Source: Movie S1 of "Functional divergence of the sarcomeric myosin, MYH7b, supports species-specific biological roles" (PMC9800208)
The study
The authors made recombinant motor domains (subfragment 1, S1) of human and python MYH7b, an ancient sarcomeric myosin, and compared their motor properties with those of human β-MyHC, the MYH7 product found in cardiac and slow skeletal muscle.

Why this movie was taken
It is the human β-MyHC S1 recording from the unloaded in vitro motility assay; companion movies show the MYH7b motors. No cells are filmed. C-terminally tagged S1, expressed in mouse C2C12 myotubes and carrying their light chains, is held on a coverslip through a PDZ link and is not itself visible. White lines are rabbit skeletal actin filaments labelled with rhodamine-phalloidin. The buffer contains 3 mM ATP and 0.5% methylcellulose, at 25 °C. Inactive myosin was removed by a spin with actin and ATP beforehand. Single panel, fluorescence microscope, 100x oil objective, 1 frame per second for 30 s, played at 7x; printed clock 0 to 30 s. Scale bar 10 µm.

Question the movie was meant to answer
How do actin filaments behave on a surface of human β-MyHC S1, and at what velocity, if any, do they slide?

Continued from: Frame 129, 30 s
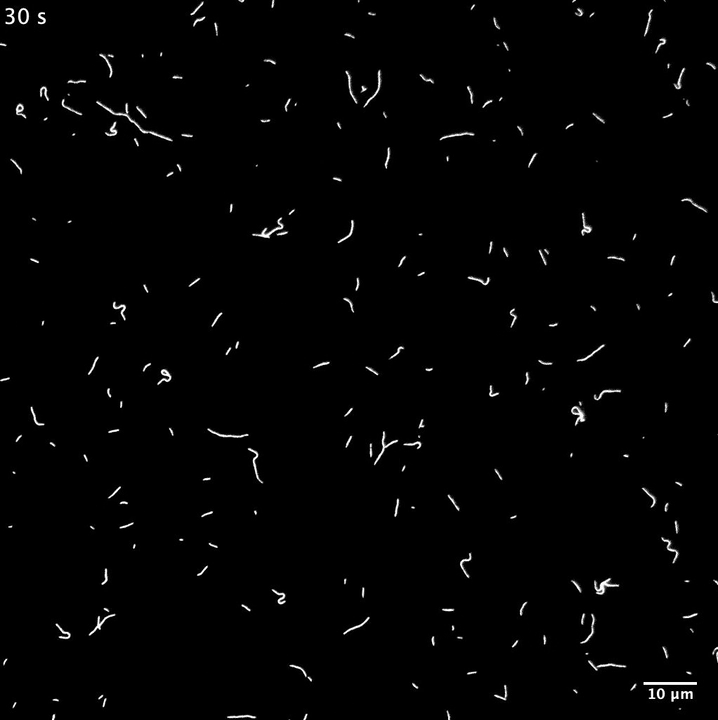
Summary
Unseen human β-MyHC S1 heads, anchored to the glass and fuelled by ATP, bind actin, stroke and release, so each filament slides according to its own polarity. From the first interval (0–3 s) to the last (27–30 s), filaments slid in all directions, with trailing actin following the leading end's path. Movers longer than about 1.2 µm held a median near 1.25 µm/s in every interval, and the freest ran at 1.3–1.5 µm/s. Those under 0.8 µm managed only about 0.75 µm/s. Above the threshold, speed did not depend on length, fitting a limit set largely by how long heads stay strongly bound; in β-cardiac myosin this is usually attributed to ADP release (PMC3375423).

Where a front lagged, motors behind it probably buckled the actin, as in the S at 9 s and the M at 18 s; the M straightened by 21 s once its front ran free. Actins that slid into contact parted again by polarity, as in the narrow loop near the top (5–11 s), and moving filaments crossed others throughout. About a third of filaments did not travel at any one time, and some coils only changed shape.

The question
On human β-MyHC S1, actin slides smoothly and continuously. Tracked across the field, all moving filaments have a median of about 1.1 µm/s (middle half 0.86–1.27), pulled down by the shortest; unhindered filaments above 1.2 µm give 1.2–1.4 µm/s. The pace at 30 s matches that at 0 s, which argues against run-down, and opposed directions exclude flow. The best single examples are the long left filament at 0–7 s and 15–18 s and the mid-field pair at 21–30 s. By the same tracking, the companion recordings of human and python MYH7b move at about 0.6 µm/s, roughly half; that is one recording each. The movie cannot prove which kinetic step limits speed.

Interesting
1. Fixed and moving filaments coexist. About a third are stationary in each interval, and they are longer on average than the movers (medians 2.1 and 1.5 µm at 0–3 s); actin of 0.4–0.8 µm rarely sticks. That is expected if holding sites are sparse and a longer filament meets more of them, but residual rigor-like heads and surface sticking cannot be told apart. Immobility is certain, its cause is not. Vary the inactive-head removal, add unlabelled blocking actin (as in PMC6494787), and test surfaces without S1.

2. Speed falls below about 1.2 µm. Shorter filaments slide slower, although they are the least often stuck; longer ones share one speed. Probably too few heads reach a very short actin to keep it always driven. The trend is clear, its cause is a guess. Plot velocity against length across S1 densities: the threshold should move to shorter lengths at higher density.

3. No severing by motors is established. The splits that looked like breaks (the V at 3–5 s, the zigzag at 7–9 s, the L and small V after 21 s) and the specks at 7 and 18 s trace back to filaments that were separate before they touched. Filament number and total length also stay level for 30 s. Myosin can fragment actin in this kind of assay (PMC7948409), so rare breaks inside tangles remain possible. Use sparse two-colour actin at faster frame rates and track length per filament.

